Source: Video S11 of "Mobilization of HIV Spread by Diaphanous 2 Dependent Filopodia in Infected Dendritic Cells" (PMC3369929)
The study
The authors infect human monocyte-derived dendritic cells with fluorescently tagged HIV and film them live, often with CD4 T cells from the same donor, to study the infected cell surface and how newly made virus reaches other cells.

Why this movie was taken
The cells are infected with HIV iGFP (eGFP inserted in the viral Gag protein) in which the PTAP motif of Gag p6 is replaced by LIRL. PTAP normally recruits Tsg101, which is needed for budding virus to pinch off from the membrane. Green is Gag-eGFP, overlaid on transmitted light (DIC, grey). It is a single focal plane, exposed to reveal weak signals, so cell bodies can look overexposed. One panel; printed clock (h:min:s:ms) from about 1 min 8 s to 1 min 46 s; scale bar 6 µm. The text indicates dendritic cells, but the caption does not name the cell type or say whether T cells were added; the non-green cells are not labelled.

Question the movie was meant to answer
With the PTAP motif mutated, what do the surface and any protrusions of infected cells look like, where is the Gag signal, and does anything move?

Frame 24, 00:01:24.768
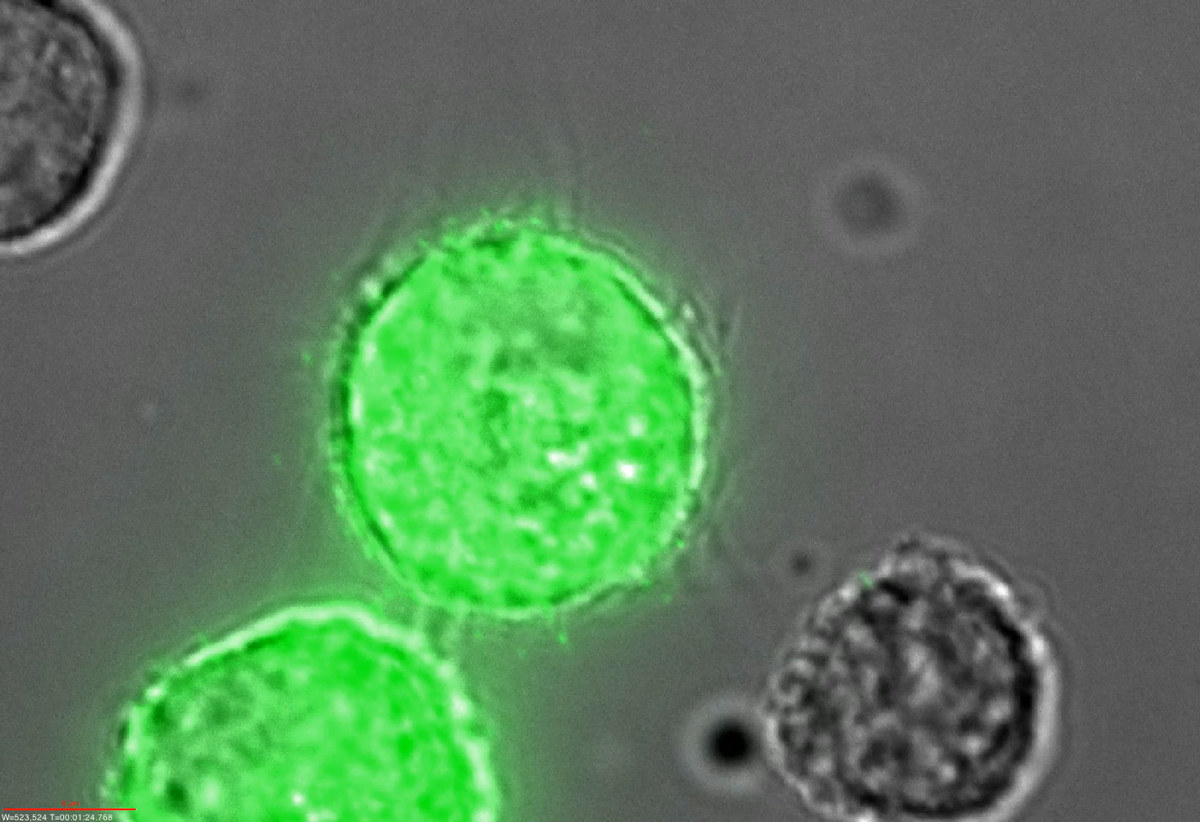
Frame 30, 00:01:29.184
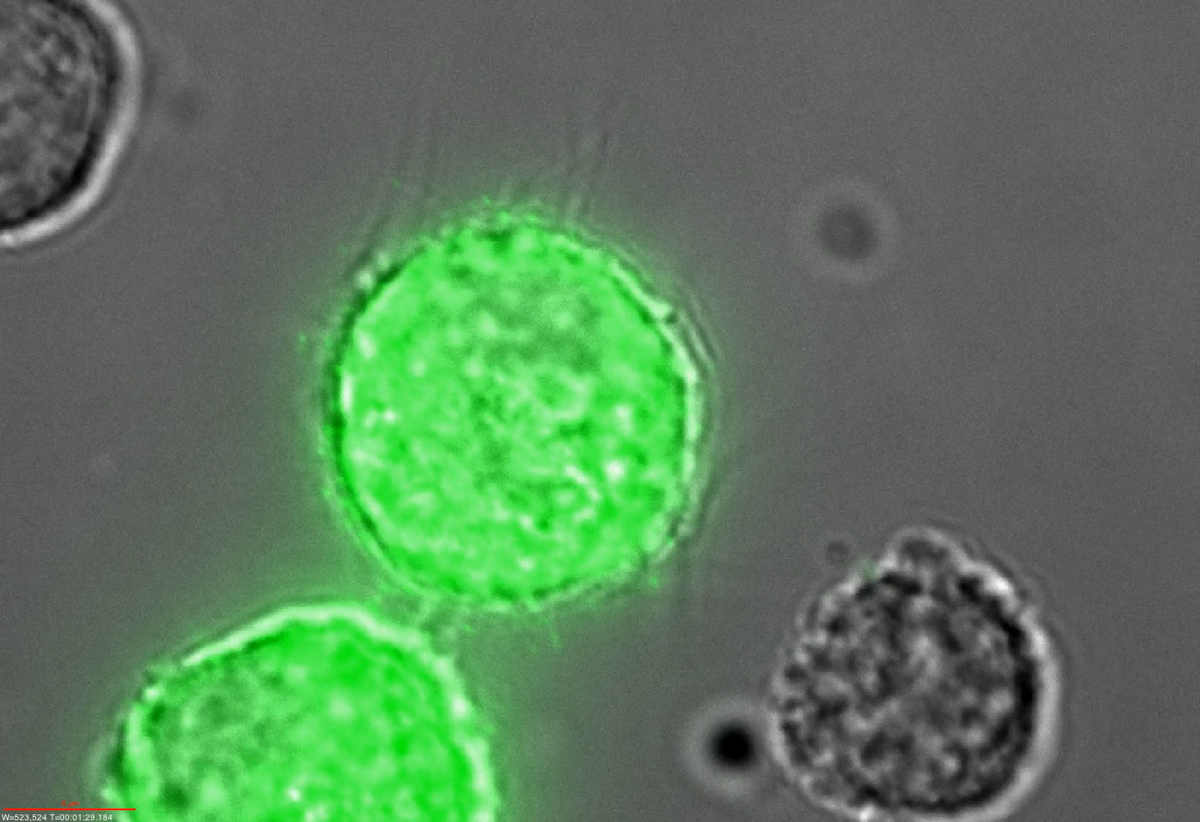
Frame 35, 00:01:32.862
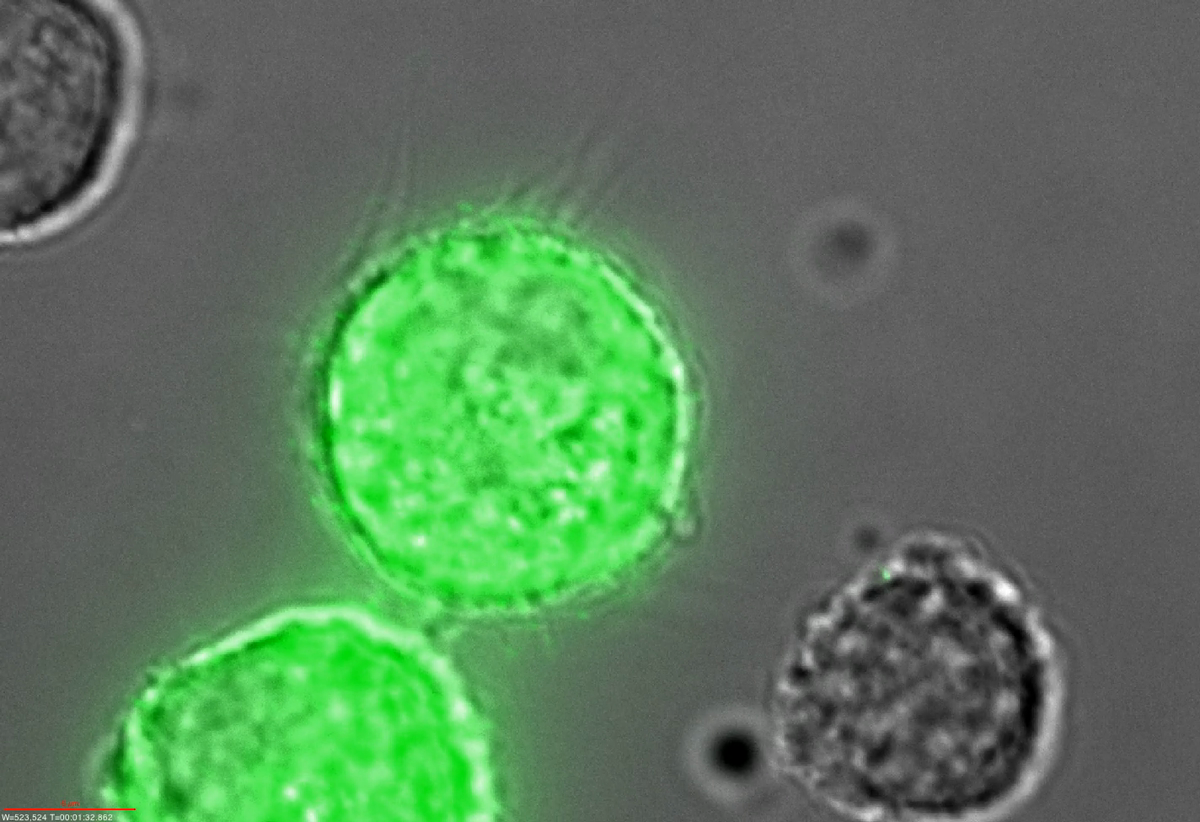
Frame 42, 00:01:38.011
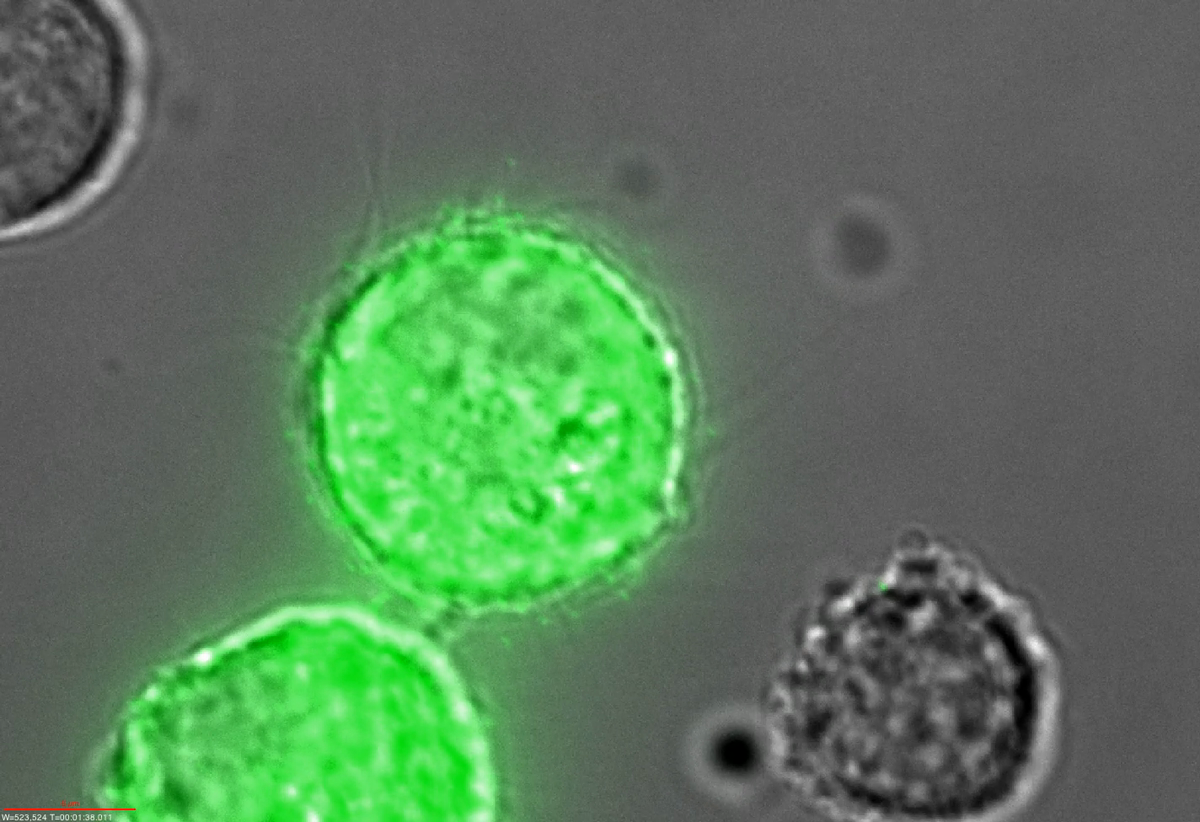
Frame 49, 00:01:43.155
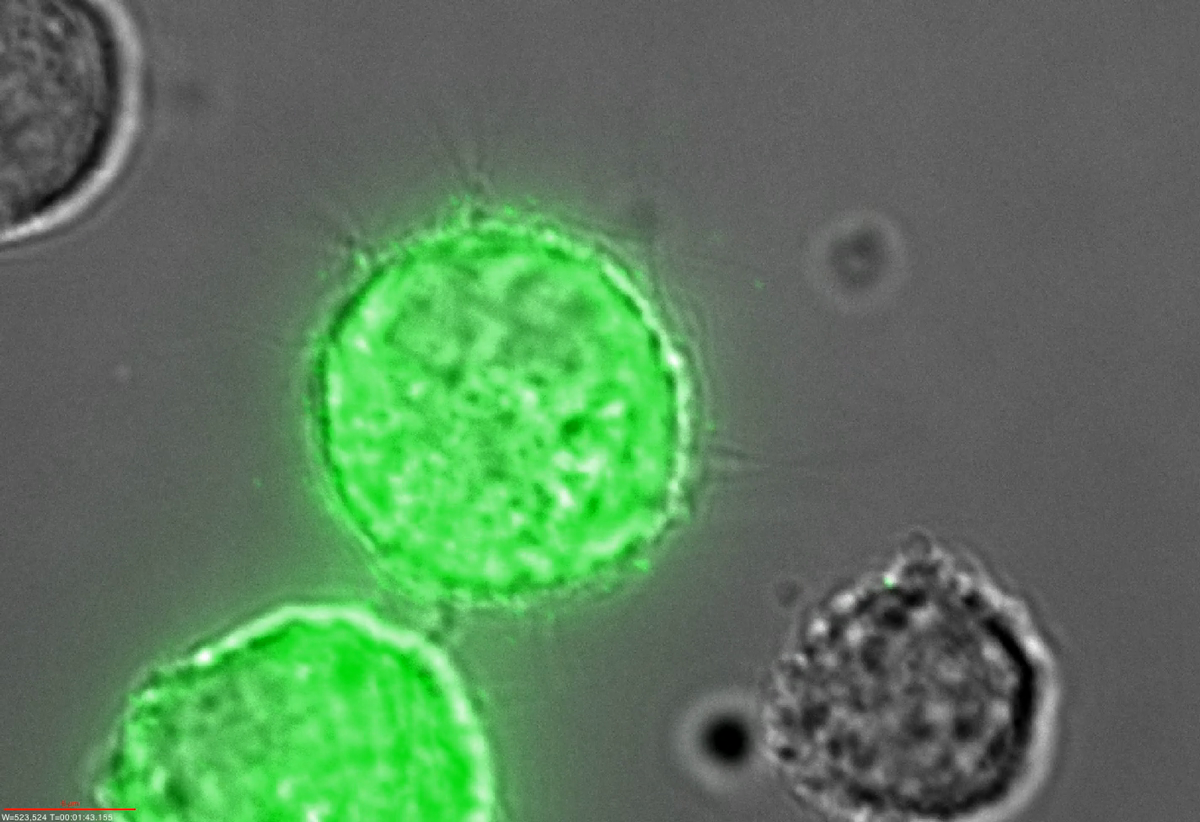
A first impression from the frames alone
Gag specks sit at or just beyond the ends of long processes whose shafts carry little Gag, and move with them. Seen: faint Gag specks recur at the far end of thin shafts several micrometres long. The upright one lasts about 1.5 s, moves about 0.6 µm the way the shaft leans, and fades with it. Another follows the swinging right-hand process for about 2 s. Known: without PTAP, Tsg101 recruitment is lost and buds should pinch off poorly. Inference: an arrested bud may occupy the filopodial tip, which would mean that completed scission is not needed for Gag to reach or stay at the tip. A Gag assembly that marks or even organises the growing tip is a speculative extension. The specks are close to noise and attachment is unresolved.

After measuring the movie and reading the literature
HIV Gag specks ride two filopodium tips
In one cell making HIV whose main budding-release motif is mutated, two spots of the viral protein Gag sat at or just beyond the ends of thin processes and swung with them, as the source paper already reports for this mutant.

The two main specks are real and move with their processes, but tip capping is not shown as a rule in this clip, and the finding is the paper's own.

The test that counts against a wider claim comes first. I marked 34 visible ends of processes on DIC images from eight preset frames, then looked for Gag. Only 2 of 34 had a speck within 1.0 µm (0.4 expected, p = 0.06), and 5 of 34 within 2.0 µm (1.9 expected, p = 0.03). The marking was not fully blind, and ends that leave focus hide their true tips, so this is not true occupancy. It contrasts with the paper's 92.5% for intact virus and does not establish a difference.

The two named specks stand up. The upright one lasts seven frames, not three, at 10-30 times local noise. As its shaft leans, it leans too: r = 0.93-0.98 in three height bands. The right-hand one, at 20-40 times noise, swings about 15 degrees at a near-constant 7.7-7.9 µm from the base, and its shaft turns in the same order over four frames. At frame 44 it lies 1.5 µm past the visible shaft end. The measured shafts add little green; the tips do. Isolated specks with no visible shaft also occur.

What are they? Shared motion points to mechanical attachment, not to an open neck. A bud and a closed particle stuck to the tip would move alike, and no test here separates them. The paper narrows this for PTAP-intact virus: uncleaved, FlAsH-positive tips and a coreless shell in electron microscopy. For the PTAP mutant it offers Fig 4E, with Gag at the ends of and along filopodia, and Fig 4F, with lengths and velocities. Figures 5, S1 and S2 do not show the mutant. Losing PTAP does not abolish release, because the Alix-binding motif remains, so 'scission not needed' stays an inference.

Among three other Gag movies, one shows Gag at process ends, one is suggestive and one unclear, all by eye and none with the mutation. The uninfected movie has no green channel.

Nearest outside work: cryo electron tomography placed 20 of 39 Gag buds on the sides or tips of filopodia. That Gag organises the growing tip is untested. What this adds is co-motion numbers for two specks on one cell.

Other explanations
1. Closed virions stuck to the filopodium (released by Alix, or left from the inoculum): same motion expected, so the movie cannot exclude it. Against: FlAsH and antibody evidence for uncleaved, cell-internal Gag at PTAP-intact tips. About 15-20%.
2. Free particles passing near by chance. For: weak coincidence overall, isolated specks, the 1.5 µm gap at frame 44. Against: shared motion of both main specks, near-constant radius of one, low speck density. About 7% for the two main specks; more for frames 1-3.
3. Noise, codec or overlay artefact. Against: 10-40 times local noise over 4-7 frames, few strong negative specks. Under 2%.
4. Gag all along the shaft, visible only where in focus. Against: shaft seen in DIC yet adds no clear green. About 3%; also compatible with 1 or the main reading.

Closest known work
PMC3369929 (opened; source, nearest): same observation, mutant and inference. Left as new: only shaft-speck co-motion numbers for two specks.
PMC2991257 (opened): cryo electron tomography; 20 of 39 Gag budding sites on the sides or tips of filopodia-like structures. Not dendritic cells, not live; no PTAP hit in the passages returned.
PMC3907034 (opened): P7L (PTAP-disrupted) Gag gives single buds and tethered lollipop-like structures in COS-1 cells; P7L-S40F gives Gag-bearing filopodia-like extensions; Alix-dependent release remains. No live tip tracking.
PMC8260224 (opened): some Gag clusters enriched at IRSp53-labelled protrusions, a possible reason for tip preference.
PMC4213559 (abstract only): S40F and filopodia-like structures.

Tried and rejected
Low-threshold detection (0.9-1.5) was swamped by halo contour bands and by equal or more negative specks; replaced by local-noise scoring. The unconstrained right-shaft angle jumped at frame 46; refit with a constrained angle and a base that still floated. Frames 4-6 speck (score about 18, 3.1-3.5 µm from the cell) has no assigned shaft; not used. General tip capping in this clip was rejected as a claim: 2 of 34 ends within 1.0 µm. S2 was rejected as a negative: DIC only (a check and its caption).

